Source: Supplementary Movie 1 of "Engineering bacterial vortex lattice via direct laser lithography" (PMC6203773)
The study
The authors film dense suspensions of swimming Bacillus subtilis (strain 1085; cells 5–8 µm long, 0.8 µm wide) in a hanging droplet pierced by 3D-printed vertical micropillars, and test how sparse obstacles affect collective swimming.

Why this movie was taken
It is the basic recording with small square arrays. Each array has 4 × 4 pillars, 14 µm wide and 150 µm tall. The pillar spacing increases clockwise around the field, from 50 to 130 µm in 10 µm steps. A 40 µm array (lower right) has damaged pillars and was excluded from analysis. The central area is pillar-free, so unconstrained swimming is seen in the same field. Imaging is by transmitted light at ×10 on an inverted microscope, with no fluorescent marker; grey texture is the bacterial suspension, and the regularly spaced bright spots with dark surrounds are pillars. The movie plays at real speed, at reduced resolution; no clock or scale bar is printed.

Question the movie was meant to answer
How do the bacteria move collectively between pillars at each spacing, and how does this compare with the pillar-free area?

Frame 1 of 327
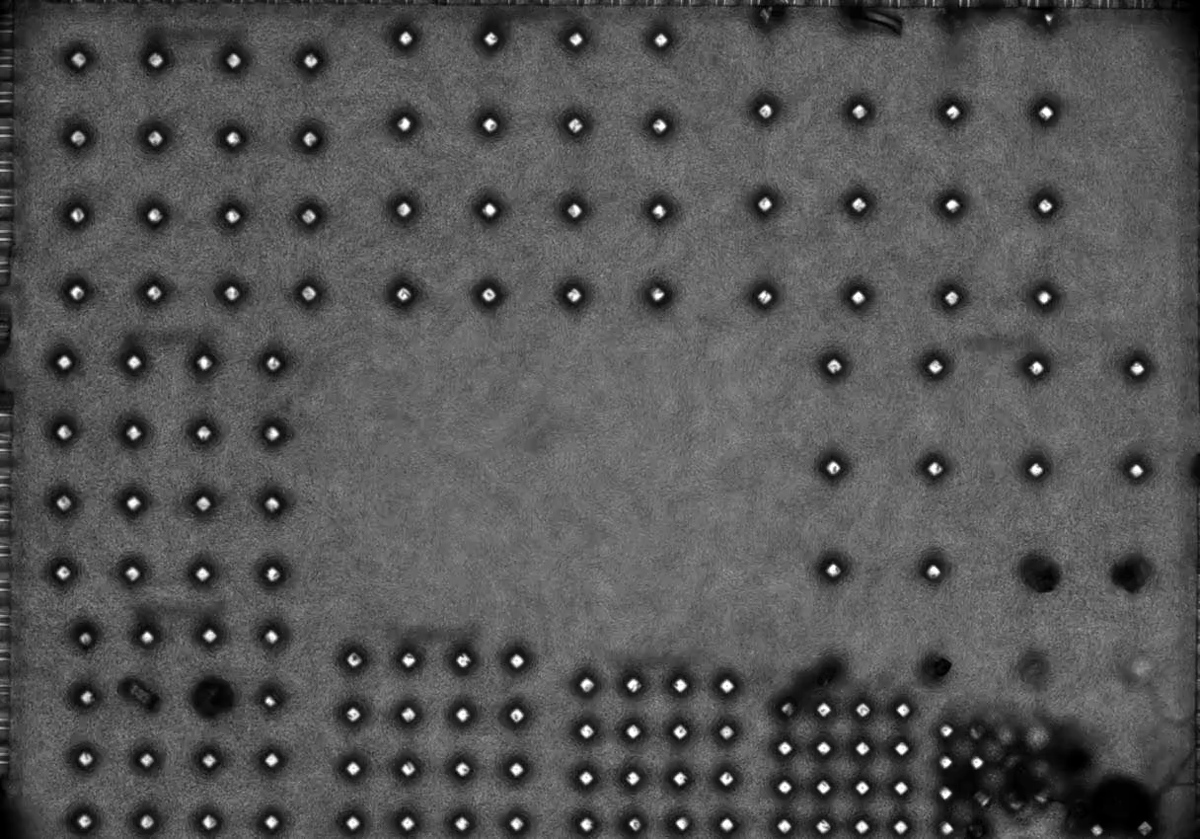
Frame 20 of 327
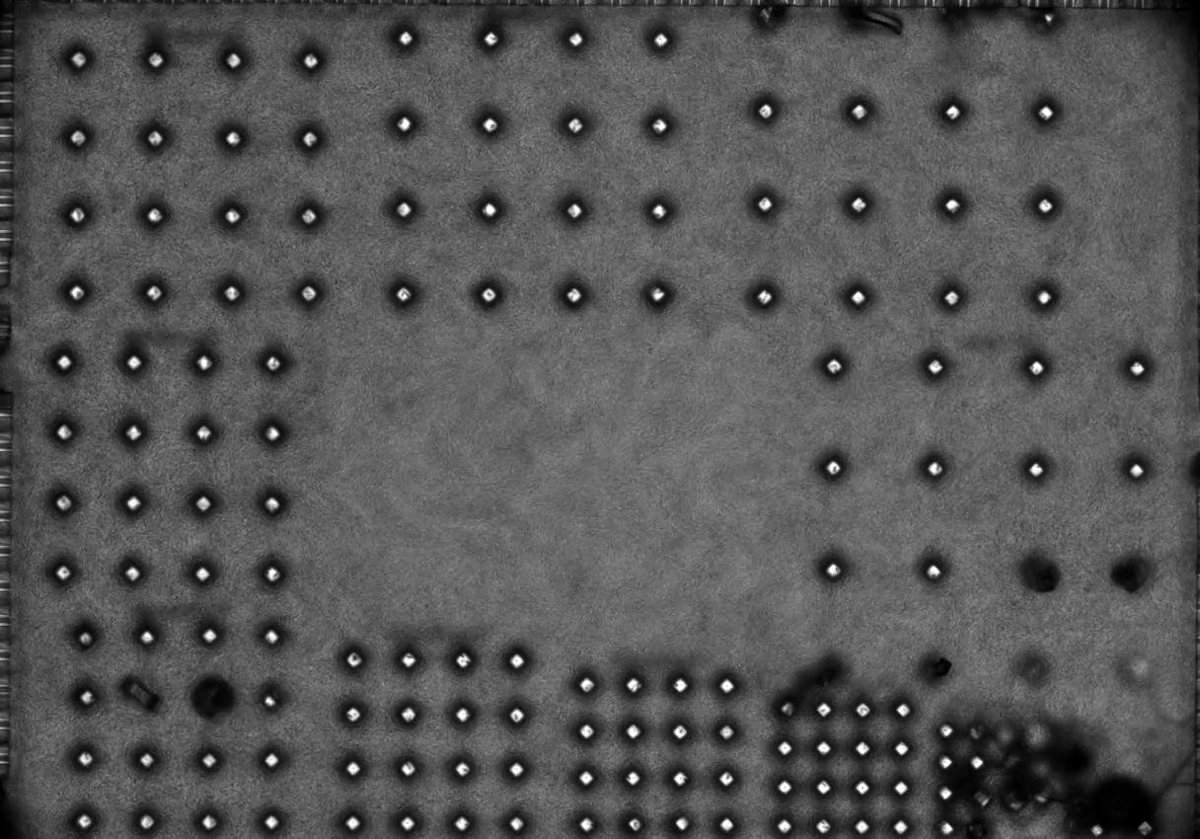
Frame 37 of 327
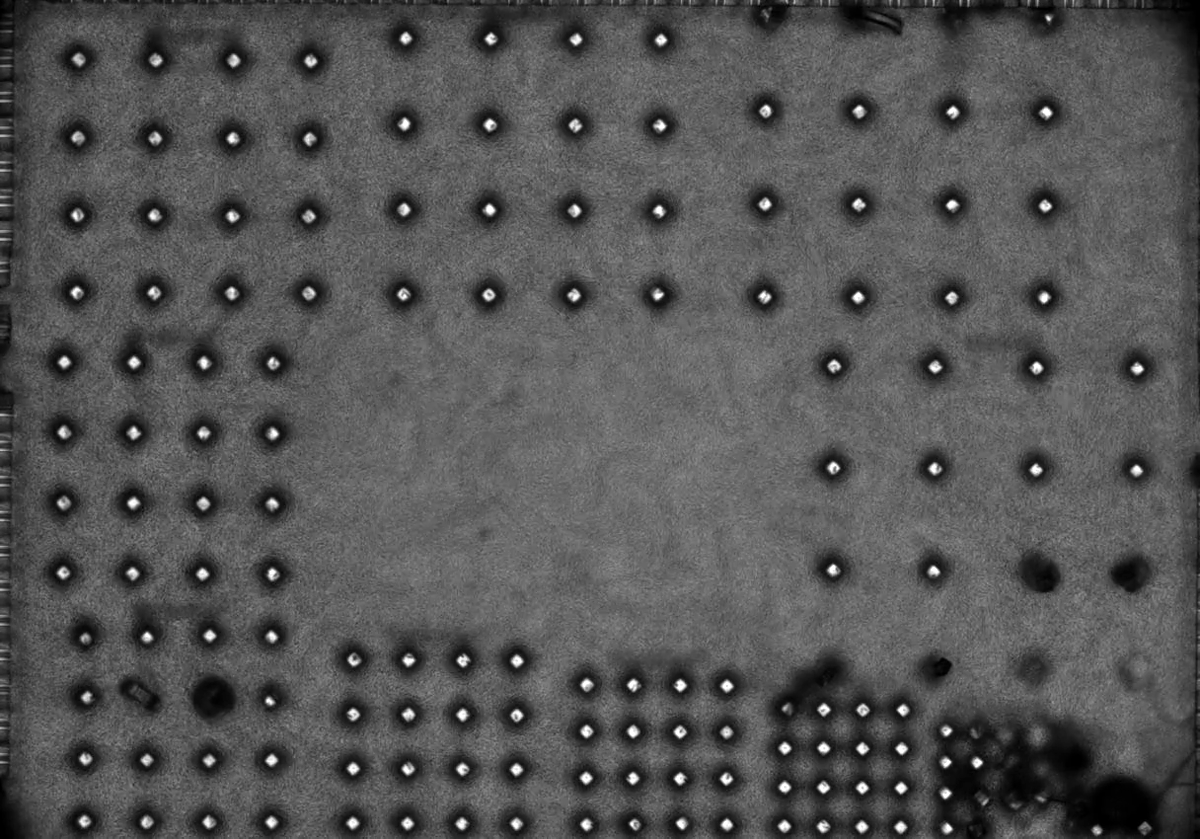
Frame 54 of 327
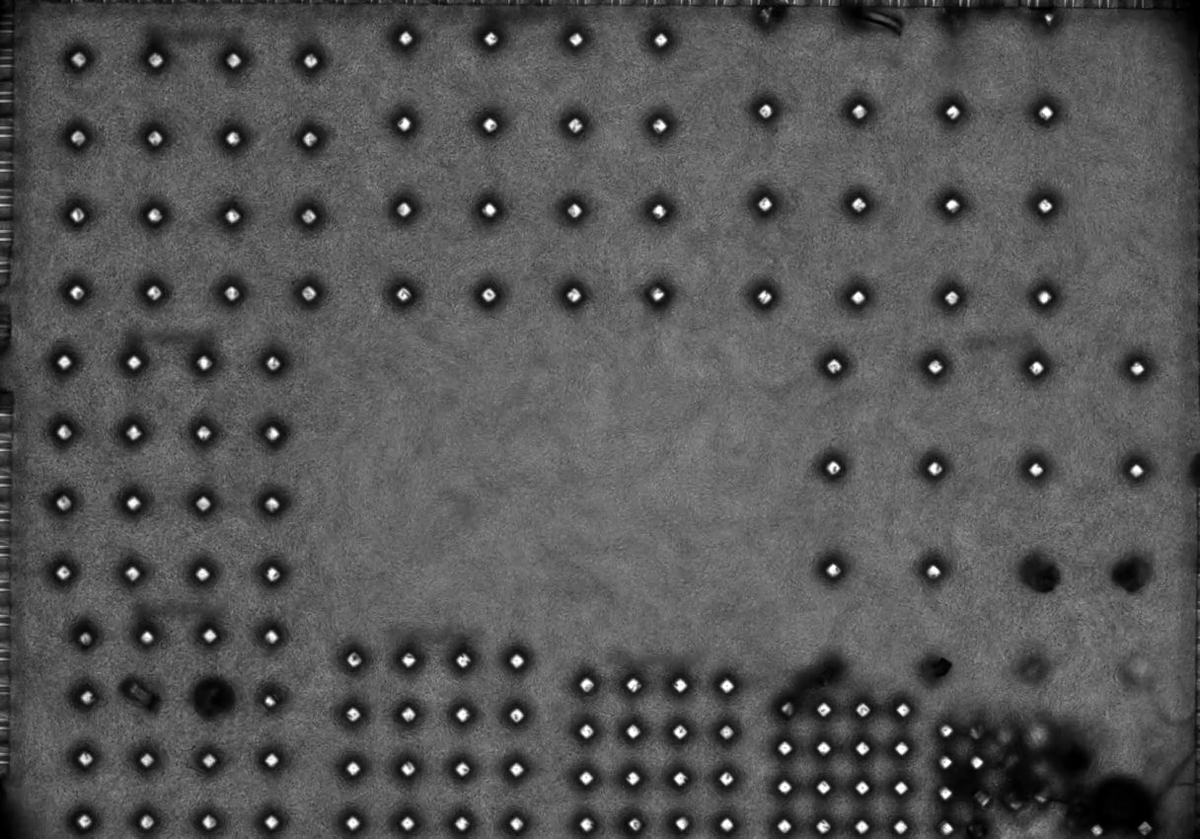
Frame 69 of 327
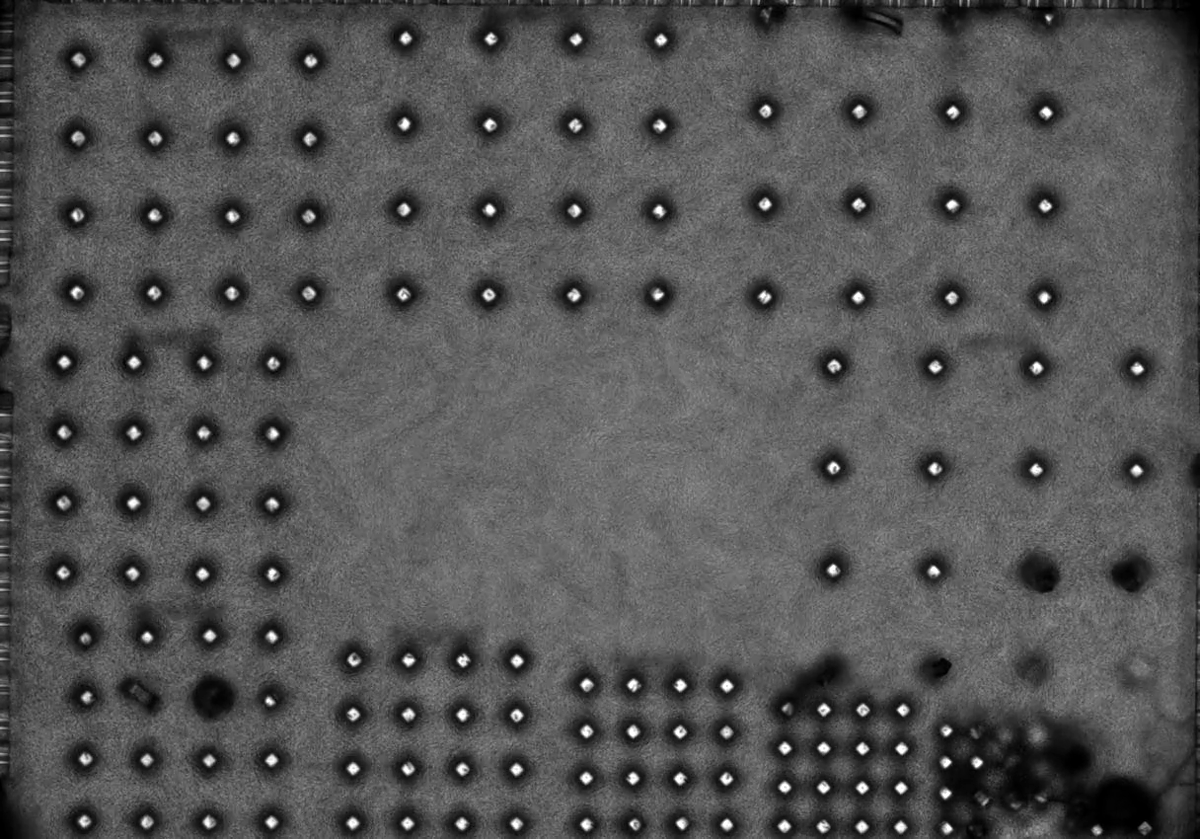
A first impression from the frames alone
Sparse pillars turn bacterial turbulence into a checkerboard of pinned, counter-rotating swirls only at 70–80 µm. The flow measurements in the notes show one swirl per gap at 70 and 80 µm, each opposite to its neighbours, with the full pattern in 98% of frames. The open centre loses most of its flow pattern within about 20 frames, and at 110–130 µm swirls keep reversing. Pillars leave most of the area open, so weak local obstruction is enough to order the whole flow. The pattern is nearly invisible in the raw texture. Pillar drag and deflection holding swirls that fit, with neighbours sharing flow along common edges, is an inference. Other work reports that periodic obstacles can stabilise bacterial vortices, so the effect is not wholly new, but the sharp dependence on spacing is the main result here.

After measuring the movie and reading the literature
Pillars pin bacterial swirls into a checkerboard
Between thin pillars 70-80 µm apart, swimming bacteria in this recording settle into steady swirls that turn opposite to their neighbours; this is real in the pixels and is the main published result of the source paper.

What could not be tested comes first. This movie is one drop for ten seconds with one array per spacing, so it cannot separate pillar drag, cell deflection and coupling between swirls. One mechanistic check failed to discriminate: saddle-like mean flow surrounds 4 of 4 interior pillars at 70 and 80 µm, but also 4 of 4 at 90 and 100 µm and 226 of 400 random points in the open suspension.

The observation itself is real. Dense Bacillus subtilis normally swim in short-lived swirls and jets. Between pillars 70 or 80 µm apart, 9 of 9 gaps hold a swirl of fixed sense, opposite to its neighbours, in at least 95% of flow fields. The full checkerboard is present in 300 and 305 of 323 fields. Neighbour anti-correlation is 0.98 and 0.97, against 0.45 at 60 µm, 0.52 at 90 µm and 0.05 at 130 µm. Virtual grids in the open centre never exceed 0.20, and shuffles that do not restore a checkerboard never exceed 0.68. The open flow loses its pattern within about 60 frames, while the 70 and 80 µm arrays keep it. Signs decoded from the authors' own overlay agree with mine in 99-100% of gap-frames at those spacings.

'Only at 70-80 µm' does not hold. At 90 µm the majority senses still form the checkerboard, intermittently. In the first 200 frames of Movie 3 the best spacings are 60 and 70 µm, and 80 µm is weaker, although the authors' full-length map shows alternation there too. Movie 7 repeats the order at 70 µm, but unevenly: 6x6 0.92, 5x5 0.71, 3x3 0.75, 2x2 0.56 and 0.15. Honeycomb arrays show none.

The likely reading, flow continuity between swirls registered by pillars, is the paper's own and remains inference here.

The source paper states and plots the finding: Fig. 1a, Fig. 2, Fig. 3, Fig. 4, and Suppl. Figs 3, 4 and 11. It gives 60-90 µm with the optimum at 70. The nearest other paper I opened, PMC4742889, orders vortices by friction in simulation.

One minor leftover: the 80 µm array has two damaged pillars, and its six gaps excluded by the authors stay ordered in 99.5% of gap-fields. That is one array without a matched intact control, and its signs are already displayed. I score the finding low: real, and already the paper's central result.

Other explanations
1. Measurement artefact (static background, compression, optical halo). Against: background removed, no drift, the same pillars in every array but strong order only in some, authors' full-resolution signs agree. Below 2%.

2. Chance or slow free turbulence. Against: virtual grids, shuffles, Movies 3 and 7. For: one drop, 10 s, one array per spacing. Below 1% for order at 70 µm; the precise optimum is less certain.

3. Each gap traps a swirl on its own and alternation is incidental. For: isolated gaps favour one sense in 73% and 76% of fields. Against: they flip 24 and 18 times in 197 fields, and 9 of 9 gaps fit one checkerboard at 70 and 80 µm. About 5%.

4. Edge currents coupling swirls as in connected cavities. The paper argues that 14-µm pillars cannot carry a loop. I have no direct test. About 8%.

5. Local depth or density differences across the field. Weakened by a different layout in Movie 3 with order still at 60-70 µm. It could help to explain why 80 µm is strong in one drop and weaker in the other. About 5%.

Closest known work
PMC6203773 (opened), the source paper: same movie, same measurement, same conclusion; it gives a 60-90 µm band with the optimum at 70 µm. Nothing of the main claim is left as new.

PMC4742889 (passages opened): theory and simulation in which friction turns active-nematic turbulence into stationary ordered vortex arrays. Same: ordered vortices from active turbulence. Different: uniform friction, no pillars, no bacterial experiment.

PMC11929451 (not opened, abstract): bacterial swirls in wells of varying radius; closed wells rather than pillars. PMC8463610 (not opened, abstract): simulated active vortex crystals.

Coupled-cavity lattices are cited by the source as ref. 30; I did not find that paper in the open set.

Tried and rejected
Rejected as explanations: drift, repeated frames and background bias; chance, by virtual grids and shuffles. Rejected as a claim: a sharp 70-80 µm window. Rejected as evidence: saddle-like mean flow at pillars, since 226 of 400 random open points show it too. Honeycomb used as a negative control. Could not be done: separate drag, deflection and coupling; many drops; full-resolution data. Not opened: Movies 4, 5, 8, 9 and 10.

